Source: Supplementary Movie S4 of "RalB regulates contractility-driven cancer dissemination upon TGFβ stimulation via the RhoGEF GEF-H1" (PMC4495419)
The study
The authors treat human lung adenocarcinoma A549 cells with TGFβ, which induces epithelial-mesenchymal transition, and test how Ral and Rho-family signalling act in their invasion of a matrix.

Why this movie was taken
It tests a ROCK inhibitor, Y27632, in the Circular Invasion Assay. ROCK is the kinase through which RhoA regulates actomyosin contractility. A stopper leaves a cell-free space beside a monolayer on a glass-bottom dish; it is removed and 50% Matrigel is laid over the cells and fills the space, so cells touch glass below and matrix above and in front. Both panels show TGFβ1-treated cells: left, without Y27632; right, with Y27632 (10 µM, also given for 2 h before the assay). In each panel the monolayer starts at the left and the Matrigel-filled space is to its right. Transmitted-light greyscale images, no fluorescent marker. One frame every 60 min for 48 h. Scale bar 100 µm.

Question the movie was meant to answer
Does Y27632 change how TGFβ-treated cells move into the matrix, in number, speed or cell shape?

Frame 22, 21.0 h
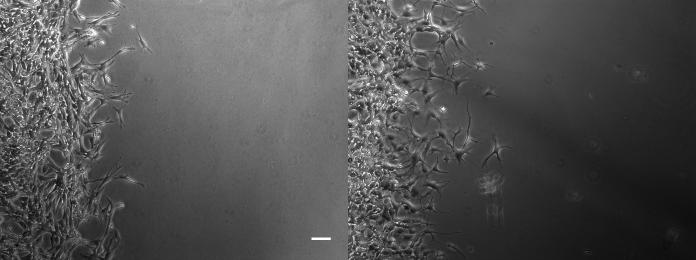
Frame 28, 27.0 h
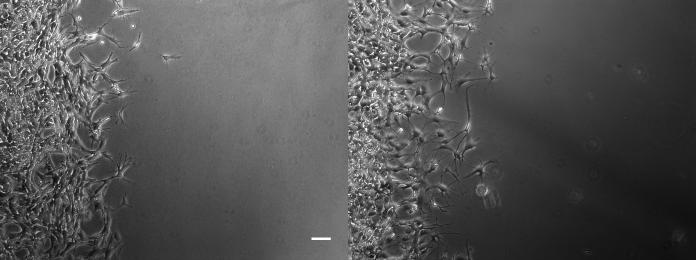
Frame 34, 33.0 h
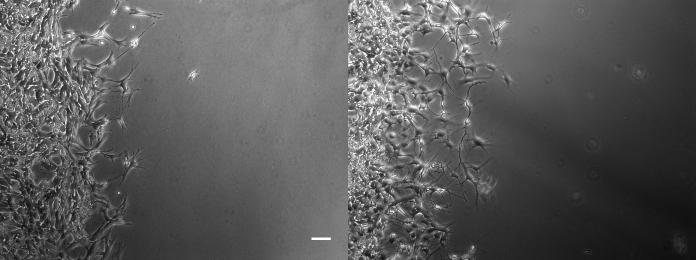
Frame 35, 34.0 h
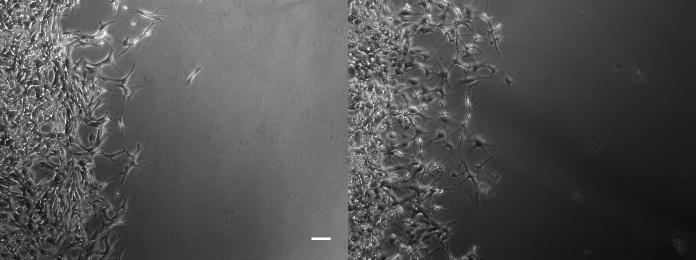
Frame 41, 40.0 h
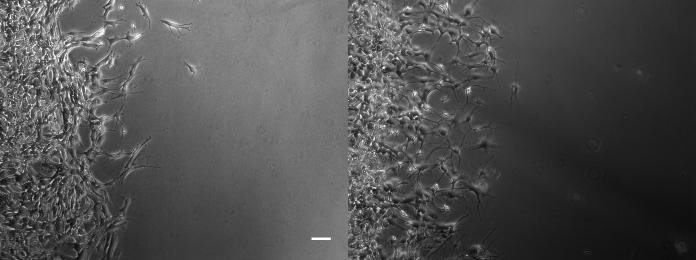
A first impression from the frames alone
A ROCK-inhibited cell body creeps up its own long process, a second cell joins the line, and a cell on the line later divides. Frames: the process grows to about 200 µm while the body stays put (15-21 h). The body then travels about 200 µm along that line (21-33 h, roughly 15 µm per hour), with the process still extending ahead. A second cell is on the line by 33 h, and the upper cell probably divides at 41-43 h. Knowledge: ROCK inhibition weakens myosin-driven body advance and rear release, and extend-then-follow movement resembles the two-stroke migration of some neurons. Inference: the process, or matrix it altered, acts as a persistent track for its owner and for followers. If so, low contractility converts cells to a track-laying mode, which could explain a broad network without greater depth.

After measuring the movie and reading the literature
ROCK-inhibited cell body travels up its own process
In one cancer cell treated with a drug that weakens contractility, a thin arm grew to about 220 µm while the body stayed still, and the body then travelled along it at ordinary speed and probably divided; nothing shows that the drug caused this or that the arm was a lasting track for other cells.

First, what could not be tested: only one field was filmed with Y27632, so neither the drug's role nor a track effect on followers can be counted. Movie S1's treated panel, which might have been a second control, is the same recording as this movie's left panel.

The event itself is real, in one cell. A cell just behind the farthest leader shows a thin dark process parallel to the sheet edge. From 13 to 21 h its body does not move along that direction (y 139-140) while the process grows from about 120 to about 190 µm, reaching 215-230 µm as the body starts to move. The body then travels along the line, x fixed within about 3 px, for about 180 µm in 11 h and about 270 µm by 40 h, at 14-16 µm/h. Drift is negligible. At frames 42-44 it rounds and becomes two bodies, a probable division.

Two details need trimming. The tip gains only about 10 px once the body is moving, then abuts a horizontal cell, after which ownership of the far end is uncertain. The second cell joins from the left at frames 30-33, sits behind the owner briefly, and does not follow to the end.

Extending an arm and moving the body into it is ordinary mesenchymal migration. S2, without drug, shows it in one cell. In the drug panel 3 of 3 bouts followed by eye show it, but only 1 of 3 has the long pause and very long arm; the same cell's earlier bout and the leader's bout do not. So the pause is not shown to be a drug effect. The speed is close to the paper's means with and without Y27632. A ridge census is mixed: lines over about 108 µm are commoner with drug, but shorter lines show no excess after frame 24.

Track-laying is not supported. There is one ambiguous follower, a similar joining in the control panel, and in S2 a lasting matrix mark that a later cell touches and leaves.

The paper reports more disseminating cells, unchanged speed and broad protrusions; the Fig. 6A inset shows long thin processes without comment. Supplementary Fig. S4 was read by legend only. The nearest paper opened describes long invasive protrusions whose body step fails under Y-27632; what remains new is one cell at a glass-Matrigel interface in which the body step goes ahead. A labelled, multi-field count would settle whether the drug matters.

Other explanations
(1) Persistent track for owner and followers: about 5%. For: 1 second cell enters the vacated line within about 4 h; in S2 a later cell does reach into the old mark at frame 27. Against: the second cell came from the side, met the owner's rear rather than an empty track, and did not reach the end; in S2 the later cell then left the mark, which lasted for hours; in the control panel a cell also comes up behind another on one line at frames 42-49, so joining a line is not special to the drug.
(2) The line belongs to several overlapping cells: about 10% for frames 14-25, where one continuous line joins the body; substantial after frame 27, when the tip meets a horizontal cell and neighbours' processes touch the line.
(3) Towing by adhesion of the tip to the upper cell: about 25% as a contributor. The body starts at frames 22-23, before visible contact at frames 26-27, so contact is not the obvious trigger; a faint earlier contact cannot be excluded at this resolution.
(4) Two-stroke neuron-like movement: one pause and one smooth advance, no repeated jumps; resemblance in form only at hourly sampling.
(5) Drift or splicing: excluded by a check.

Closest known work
Nearest: PMC10605924 (opened by keyword passages): cancer cells send out 30-100 µm protrusions and bodies follow; needs myosin II, and with Y-27632 some protrusions remain but bodies fail to cross. Same: extend then follow. Differs: basement membrane and collagen barrier, opposite drug outcome. Left as new: one cell whose body does advance along a 215-230 µm process in Y27632 at a glass-Matrigel interface.
PMC6342997 (opened by passages): A549 and other cancer cells migrate along fibroblast protrusions in collagen like trains on a track. Differs: heterotypic, no ROCK inhibition found in the passages read.
PMC4848558 (opened): Rho/ROCK inhibition gives monocytes long trailing ends with near-normal speed on 2D surfaces. Differs: cell type, tail rather than leading process.
PMC9110550 (opened): HT1080 keep 45-65% of speed in ready-made tracks under Y-27632 or blebbistatin and become longer. Differs: laser-cut tracks.
PMC11790904 (opened): neuronal leading process then myosin-driven somal translocation. Differs: neurons.
PMC10848534 (opened): nuclei moving inside stem cells; not the same.
PMC3368365 (opened): Y-27632 raises SW620 invasion; no process following in the passages read.

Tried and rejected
First ridge census missed the focal process at frame 22; discarded. The repaired one finds it but is insensitive near crowds, marks few lines, and shows no excess of lines of at least 15 px after frame 24. S1 right as a separate control: same recording. Ridge-traced tip at frame 22 and from about frame 25 rejected because the trace runs into the horizontal cell. A process not followed: a thin oblique line below the focal body (about x 450-467, y 145-160, frames 9-16) was not entered by that body; its owner is unclear, so a long process does not always draw a body. Chance-corrected follower count: not possible with one field, hourly frames and no labels. Searches found no paper with this exact sequence; limited evidence, as only titles and abstracts are matched.

